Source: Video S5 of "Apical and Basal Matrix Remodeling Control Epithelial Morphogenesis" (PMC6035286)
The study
The authors image the wings, legs and halteres of Drosophila during the first hours after puparium formation (APF), when imaginal discs are turning into adult appendages. They ask how the epithelia change size and shape, following cell outlines, extracellular matrix and Myosin-II.

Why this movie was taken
It is a close-up of the wing disc epithelium in the later part of the period studied, with filming beginning at 6 h APF. No mutant or drug treatment is mentioned. The disc was dissected and cultured ex vivo in insect medium with ecdysone and insulin. Cells express E-cadherin-GFP (white), which marks the cell outlines at the apical junctions; the view shows apical sections of the epithelium. Single panel. A stack was taken about every 5 min; the printed clock runs from 00:00 to 00:45, read here as hours:minutes. Scale bar 10 µm. The orientation of the wing axes in the frame is not stated.

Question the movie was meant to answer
What, if anything, happens to the apical size, shape and neighbour contacts of wing epithelial cells during this period?

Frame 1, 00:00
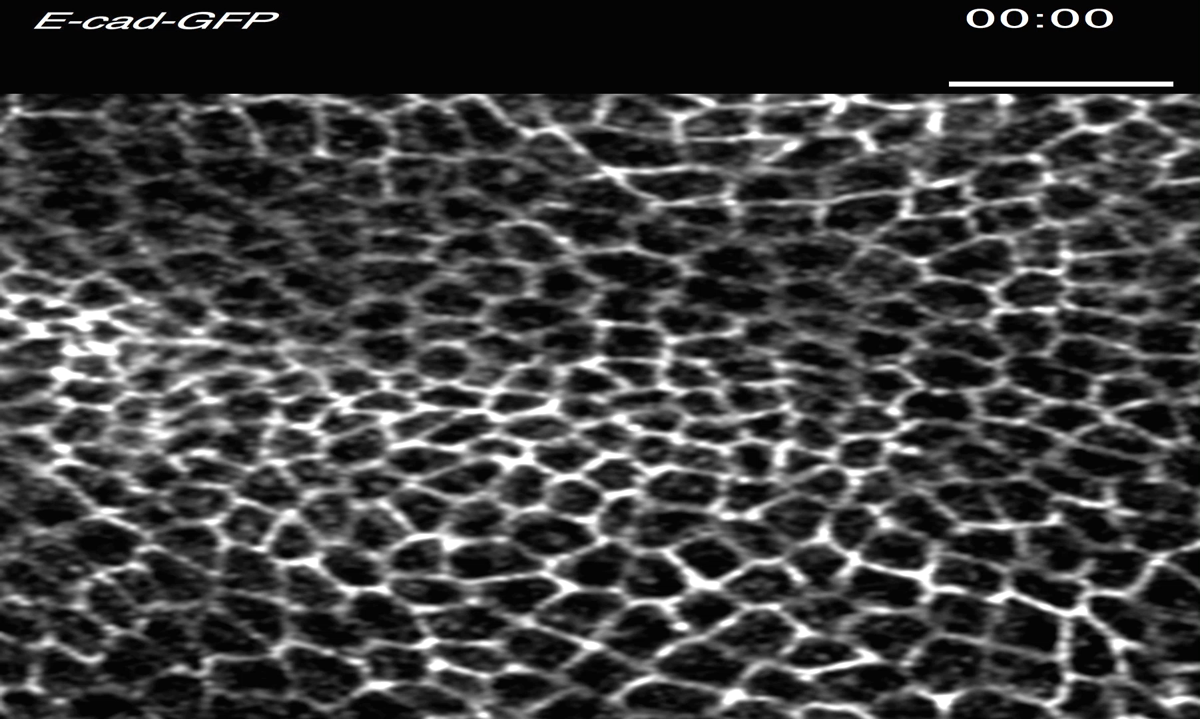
The wing disc epithelium is a single sheet of polarised cells, tall and narrow in the larval pouch, joined near their apical surfaces by belts of E-cadherin. Each E-cadherin molecule binds its partner on the neighbouring cell and links through catenins to actin and Myosin-II, so the belt both holds cells together and carries tension. The sheet's basal side rests on extracellular matrix. At pupariation, ecdysone triggers eversion, and the wing must expand and elongate. Apical area can grow if cells shorten and flatten, while tissue shape can change through cell stretching or neighbour exchange; the movie can help separate these, though an apical view does not show cell height.

At 6 h APF the sheet is continuous and tightly packed, with E-cadherin outlining polygonal apices only about 2–4 µm across. Apical size is uneven: a band of smaller, strongly outlined cells crosses the tissue, with larger cells on its flanks. The band might mark a patterned region such as the future margin, or a curve in the sheet. Many apices look longer along the band, but the stretched lettering suggests the image is widened, so true elongation is uncertain. Where outlines fade, the junctions probably leave the section plane. Whether contacts are being exchanged requires later frames.

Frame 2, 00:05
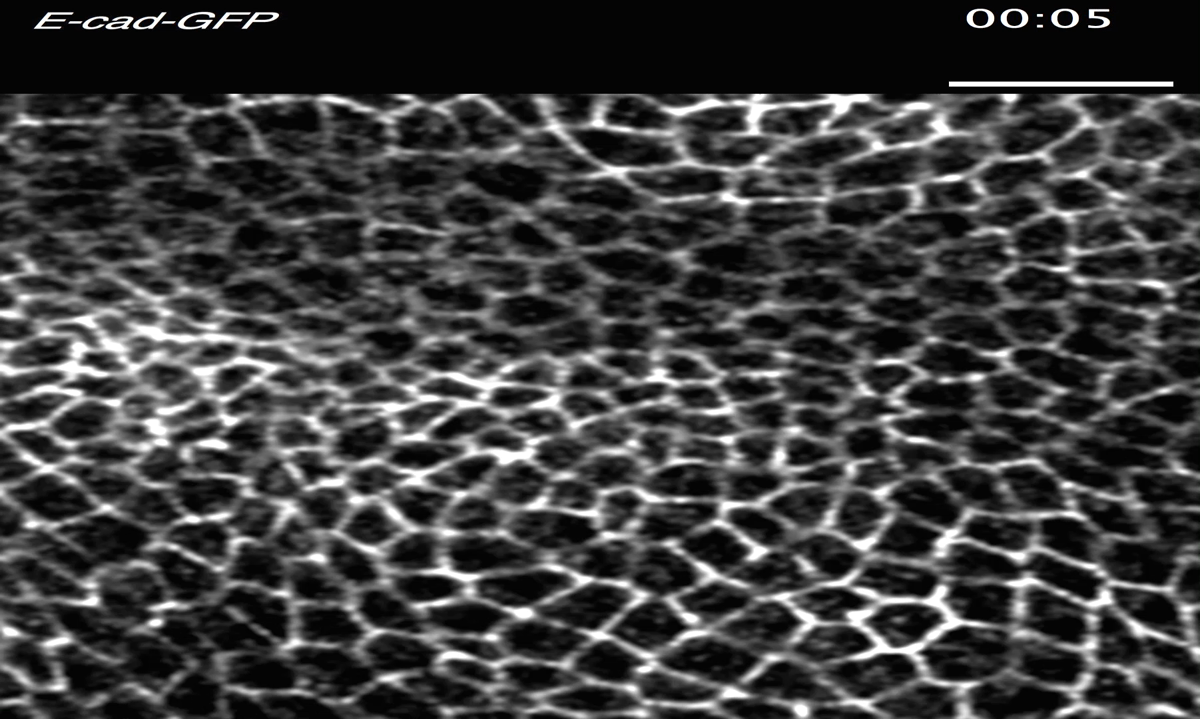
The wing sheet moves almost as one piece over these five minutes, and its cells stay joined to the same neighbours without changing apical size. The cells travel together by about 0.6 µm, mostly across the band. The movement is smallest, about 0.3 to 0.5 µm, on one flank and reaches about 1 µm on the larger-celled flank. This smooth gradient fits drift with a slight rotation of the cultured disc better than shear between groups of cells. Followed apices keep their area to within about one percent, so neither expansion nor constriction is under way. The main junctions stay about the same length, and no contact clearly shrinks to a point and reopens between new partners. E-cadherin belts probably carry the movement through the sheet.

Some outlines sharpen, both on the larger-celled flank and at the crowded end of the band, where apices are now easier to separate. Because neighbouring areas brighten or dim together, this more likely reflects junctions entering or leaving the section than E-cadherin being recruited. Five minutes is too short to rule out slow neighbour exchange.

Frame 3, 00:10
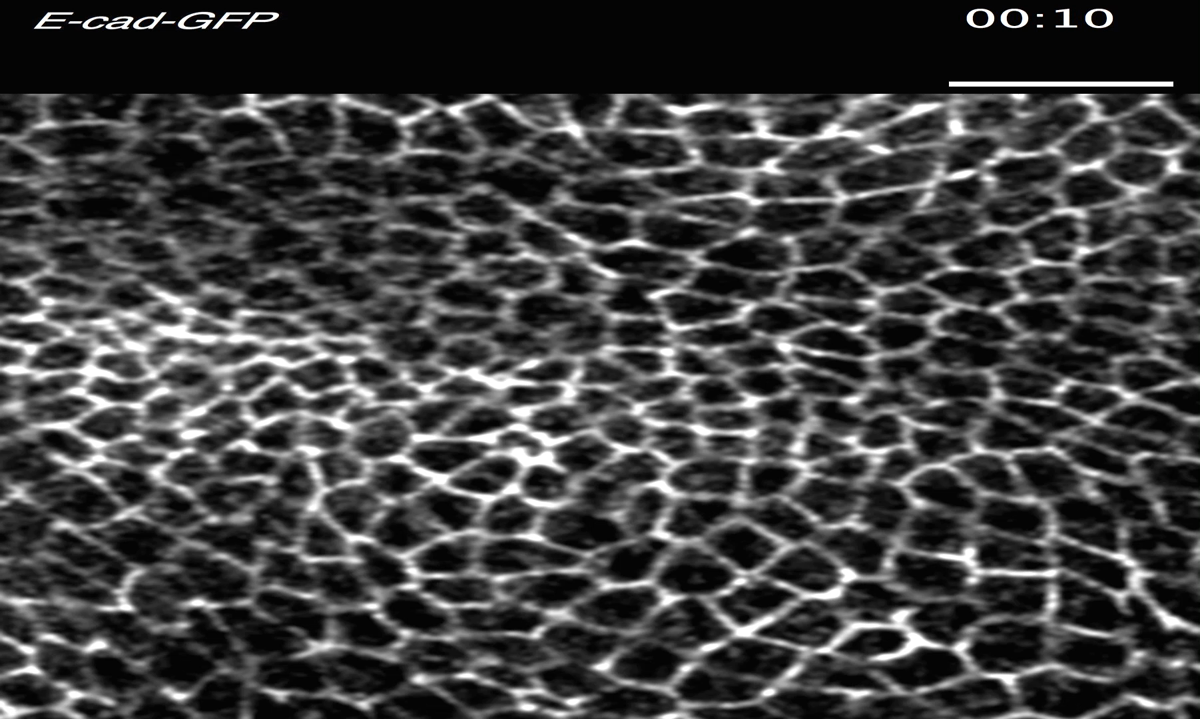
The wing sheet glides about 1 µm along the band, away from its crowded end, and turns slightly, but its cells hardly deform. Followed apices change area by only about one percent, within uncertainty of no change, so this is mainly movement of the cultured disc rather than morphogenesis. On the larger-celled flank, four cells almost meet at one point. This could be the intermediate of a T1 exchange, in which Myosin-II typically shortens a junction before a new one grows between different partners. The same four cells already lay around this point with very short junctions between them, and no new contact has lengthened, so the exchange is only a candidate. Near this group, the strong outline seen at 00:05 around one cell now surrounds its neighbour, so E-cadherin contrast changes from cell to cell while each apex probably keeps its shape; a small change in section level would do this.

On the opposite flank, many blurred outlines become crisp together, probably because the section now cuts their E-cadherin belts more squarely. Apices there are easier to see but not larger, so there is no evidence yet for sheet-wide apical expansion.

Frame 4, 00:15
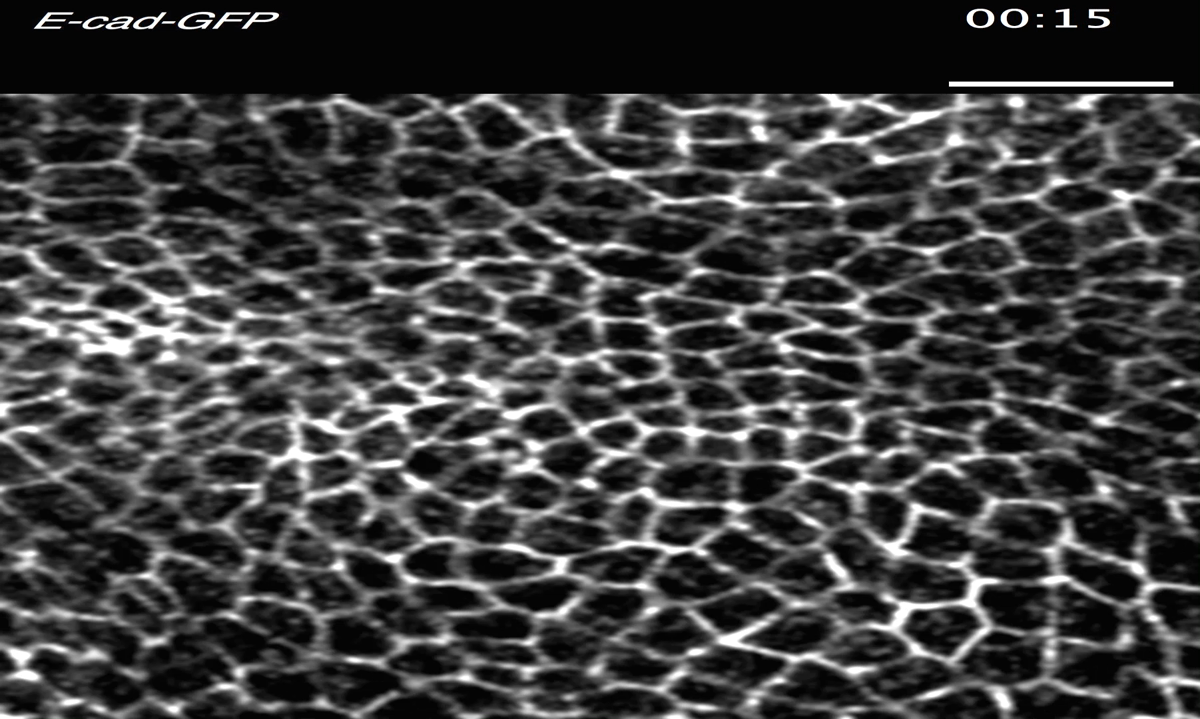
The wing sheet drifts back by about half a micrometre, and its cells may be starting to spread: the area enclosed by followed cells rises by about two percent, similarly along and across the band. So small a gain in one step could still be tilt or measurement error, and E-cadherin belts keep the layer unbroken with no completed neighbour exchange. At the four-cell candidate, outlines still converge sharply on the same four cells, and no new junction has grown between different partners. It may be a stalled or slow T1, or a stable short contact. The strong outline nearby is again around the cell that carried it at 00:05, which remains a broad polygon, so the change at 00:10 was in which belts were sectioned well rather than in cell shape.

The most visible change is at the crowded end of the band, where the brightest outlines now occupy a narrower strip and the apices beside it are easier to separate. Many of these belts sharpen at the same time as those of broad apices on the adjoining flank, so a moving curve in the sheet probably explains much of it, with local apical expansion possible.

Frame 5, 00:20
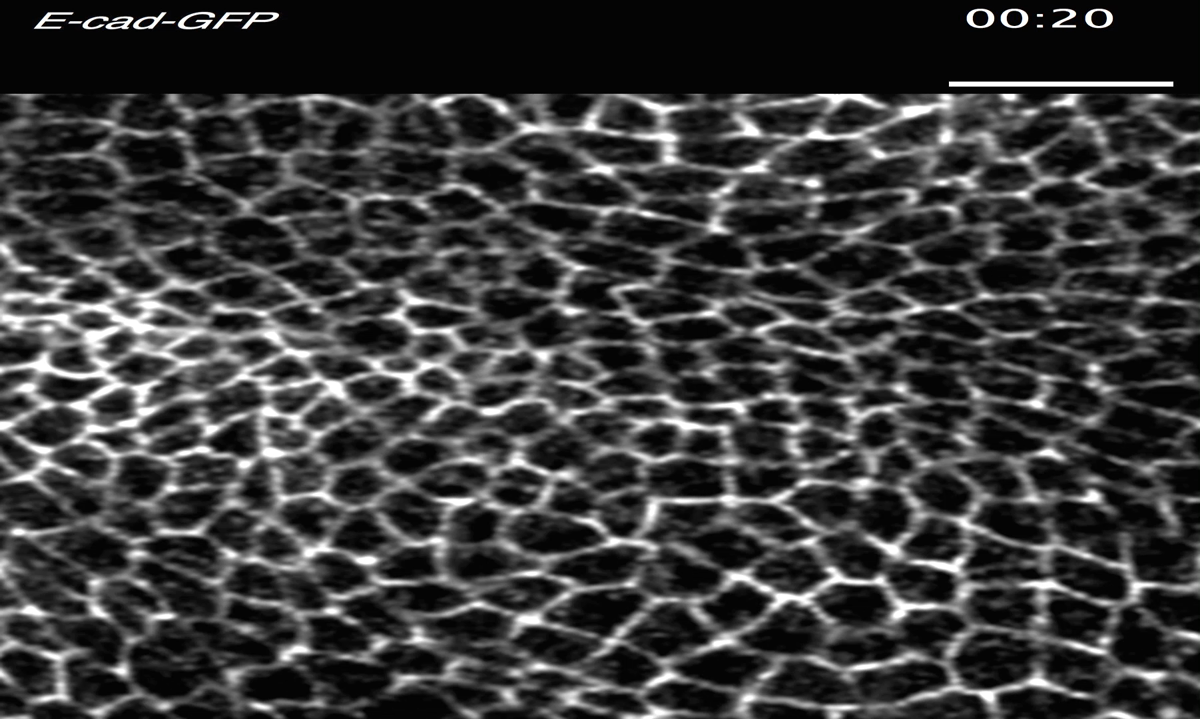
The wing cells now begin to spread their apices measurably while keeping their neighbours. The area enclosed by followed cells grows by about 3 to 4% in five minutes, by similar amounts along and across the band, so the sheet is expanding rather than elongating in one direction. The gain adds to the smaller one at 00:15. Cells around a prominent junction running across the band move together by about 1 to 1.5 µm toward the crowded end, keeping that junction as a shared edge, while cells further along the band move roughly half as far. This gradient is how a spreading sheet would move. Tilt is less likely to be the whole cause, because it would change projected size mainly along one axis.

At the crowded end, E-cadherin belts that were blurred now close into separate polygons, and strong outlines spread well beyond the former strip. The simultaneous sharpening probably means the section cuts more belts near their apical level; rapid E-cadherin recruitment across so many cells is less likely.

Around the four-cell candidate, edges still converge, but no new junction can be traced lengthening. The early gain in area therefore comes with no sign of neighbour exchange.

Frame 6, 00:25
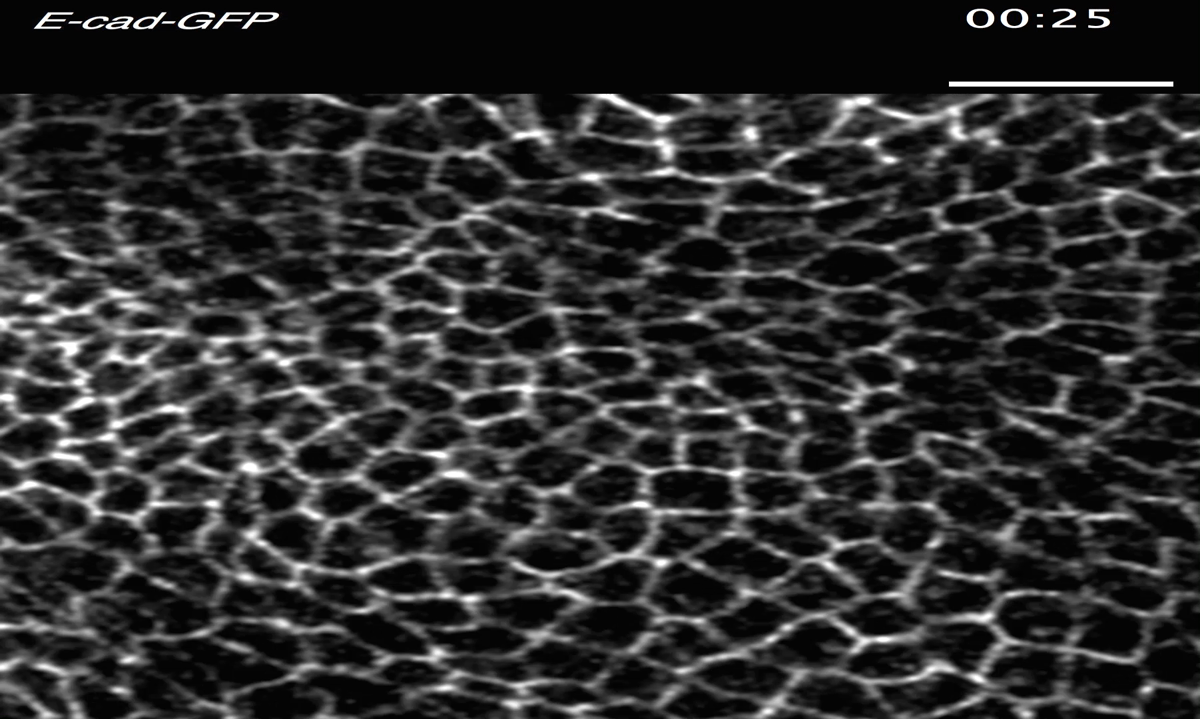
The wing epithelium takes its largest step of apical expansion so far: followed cells gain about 6 to 7% in area within five minutes, and cells of the small-celled band gain nearly 10%. The stretch is about equal along and across the band, so the apices enlarge without a common direction of elongation. Cells at the crowded end keep their neighbours as they travel about 1 to 1.5 µm, partly toward that end and partly toward the larger-celled flank. Apical area gained this fast, without visible division, would fit tall cells shortening and widening, although an apical view cannot show their height.

The prominent crossing junction becomes fainter, yet the small cells on either side remain adjacent, so this is neither a shrinking contact nor lost adhesion. Junctions dim by about a quarter in the band and on the larger-celled flank, and the cell interiors dim as well, so a change in imaging depth or brightness is likelier than E-cadherin turnover. Dilution of E-cadherin along longer junctions could contribute only a little in one step.

The four cells at the T1 candidate remain grouped, but their shared vertex is too faint to read as an exchange.

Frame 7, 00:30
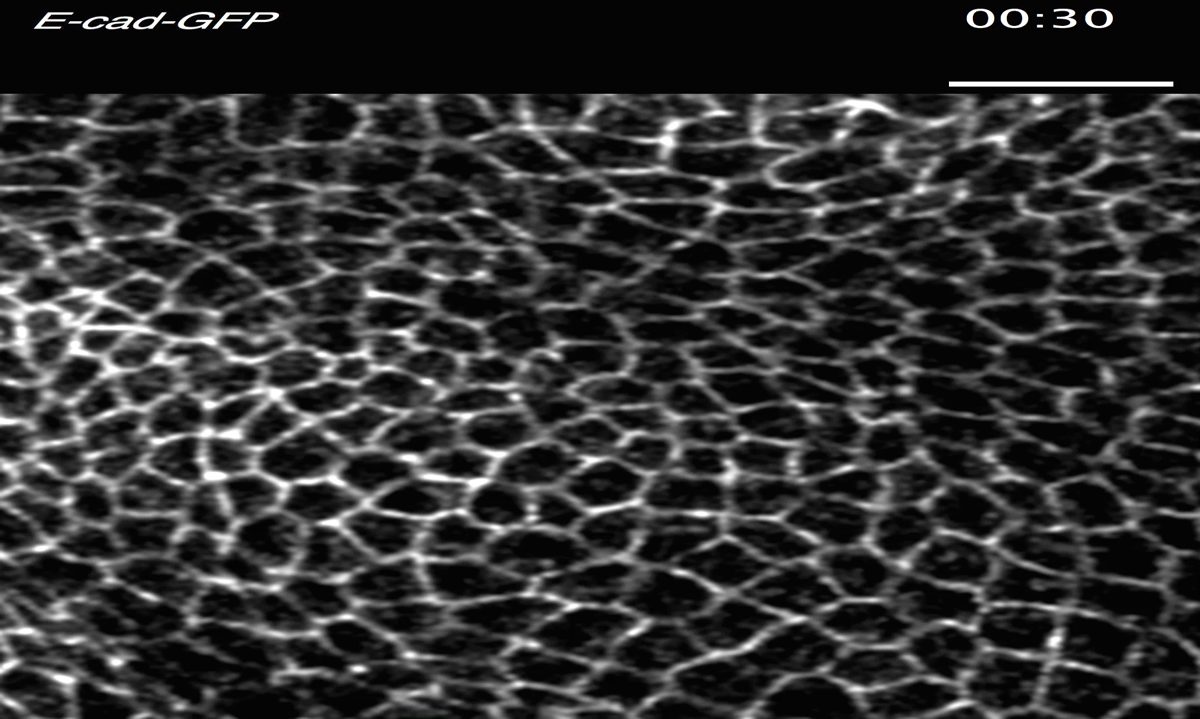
The wing cells continue to expand apically, by another 4 to 5%, while the sheet stays joined. Cells at the crowded end of the band move about 1.5 µm toward that end, those near the middle about 0.5 µm, and those at the other end hardly at all, so the tissue lengthens by about 3% along the band. It also widens by about 2% across it. Cells in the band gain more area than those on the flanks, so the apices that started smallest are catching up with their larger neighbours. A flattening curve could add to the effect, but the growth in both directions and in individual followed cells argues that much of it is real cell spreading.

The crossing junction is a strong edge again within its displaced patch, with the same cells on either side. Its return supports the view that it dimmed through imaging at 00:25 rather than by losing E-cadherin. On the adjacent flank, belts that were blurred now enclose broad apices; because they sharpen together, part of that change reflects a better section level.

No T1 can be followed to completion, so cell spreading rather than intercalation accounts for the change.

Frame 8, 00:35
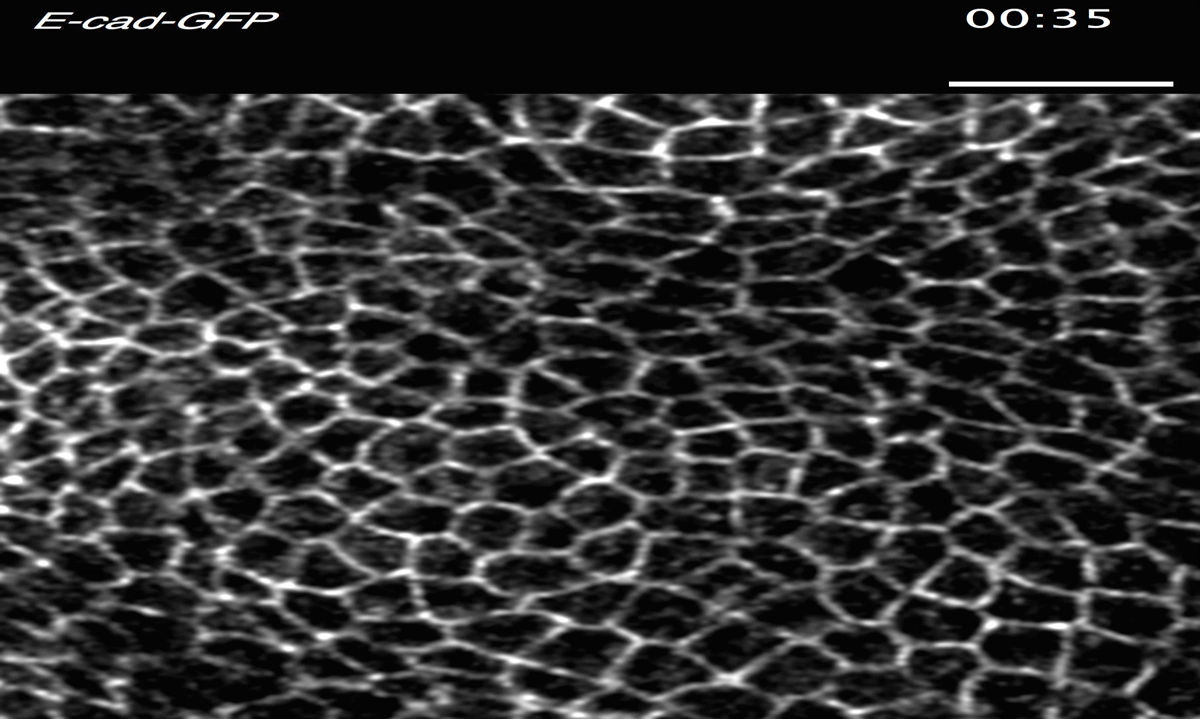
The wing sheet continues to spread as its cells widen, adding about 4% in area over these five minutes. Cells at the crowded end of the band move about 0.5 µm further toward that end, while those at the opposite end move about 0.5 µm the other way. Across the band, the larger-celled flank moves about 2 µm away while parts of the opposite flank barely shift. The resulting stretch is close to 2% along the band and 2.5% across it, and it again falls mainly on the small-celled band. The movement is shared among apices that keep their neighbours, so the tissue enlarges by changing cell size rather than by inserting or exchanging cells. A curved sheet flattening into the section could add to the apparent gain, but the similar growth in both directions makes it an incomplete explanation.

The crossing junction dims again, but the cells beside it travel with it and remain adjacent, so imaging depth is still the likelier cause than E-cadherin loss. Just beyond it, a small dark apex has incomplete outlines; a narrow cell has occupied this place since the earlier frames, so it is a persisting neighbour and not evidence of a T1 or extrusion.

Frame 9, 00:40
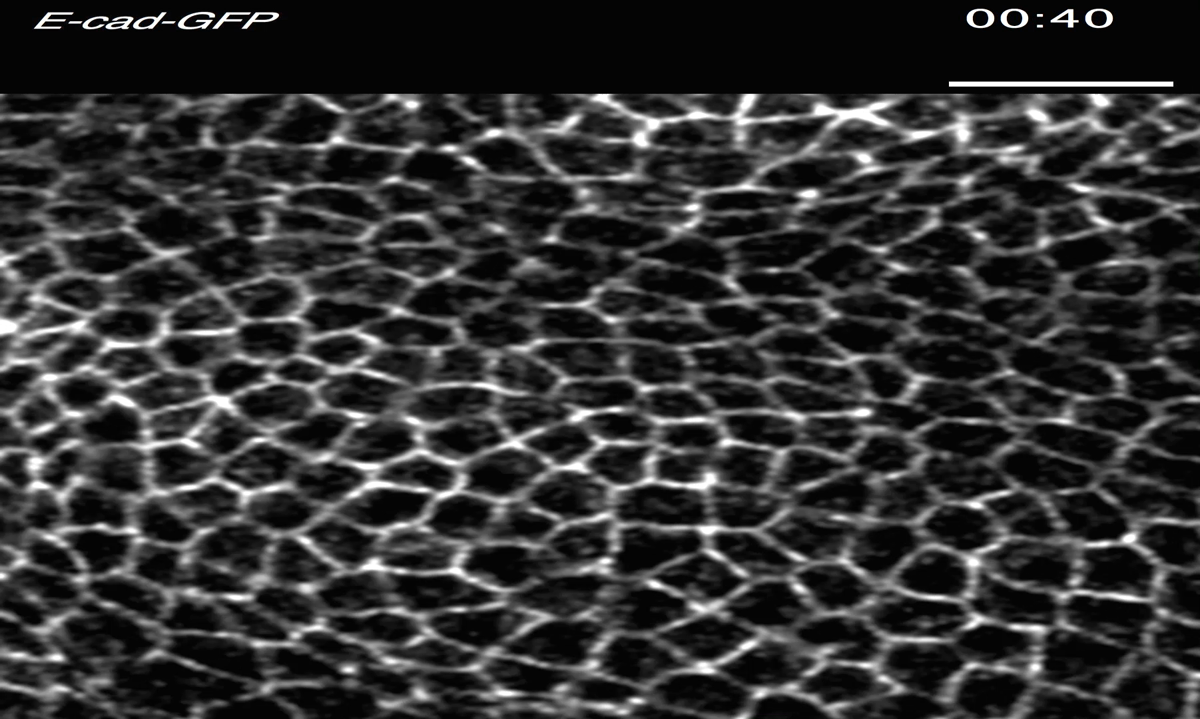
The wing cells keep expanding even as the whole sheet drifts about 1 µm toward the crowded end of the band. Drift alone would carry all cells equally, but cells at the crowded end move about 1.5 to 2 µm, those in the middle about 1 µm, and those at the opposite end less than 1 µm. The tissue between them is therefore stretched, and followed apices gain a further 3 to 5% in area. This time most of the stretch lies along the band, with less across it. Cells of the band, which began as the smallest, are now close in size to those on the flanks. Shortening and widening of columnar cells would explain the gain, but their height is not visible.

The crossing junction has sharpened again, and the small dark apex beyond it now has a closed outline, which argues against adhesion loss or extrusion.

Between these regions, four matched cells meet almost at a point, as they did five minutes earlier. Such a vertex could precede a T1, but no new contact lengthens, so the E-cadherin network is stretching with little or no neighbour exchange.

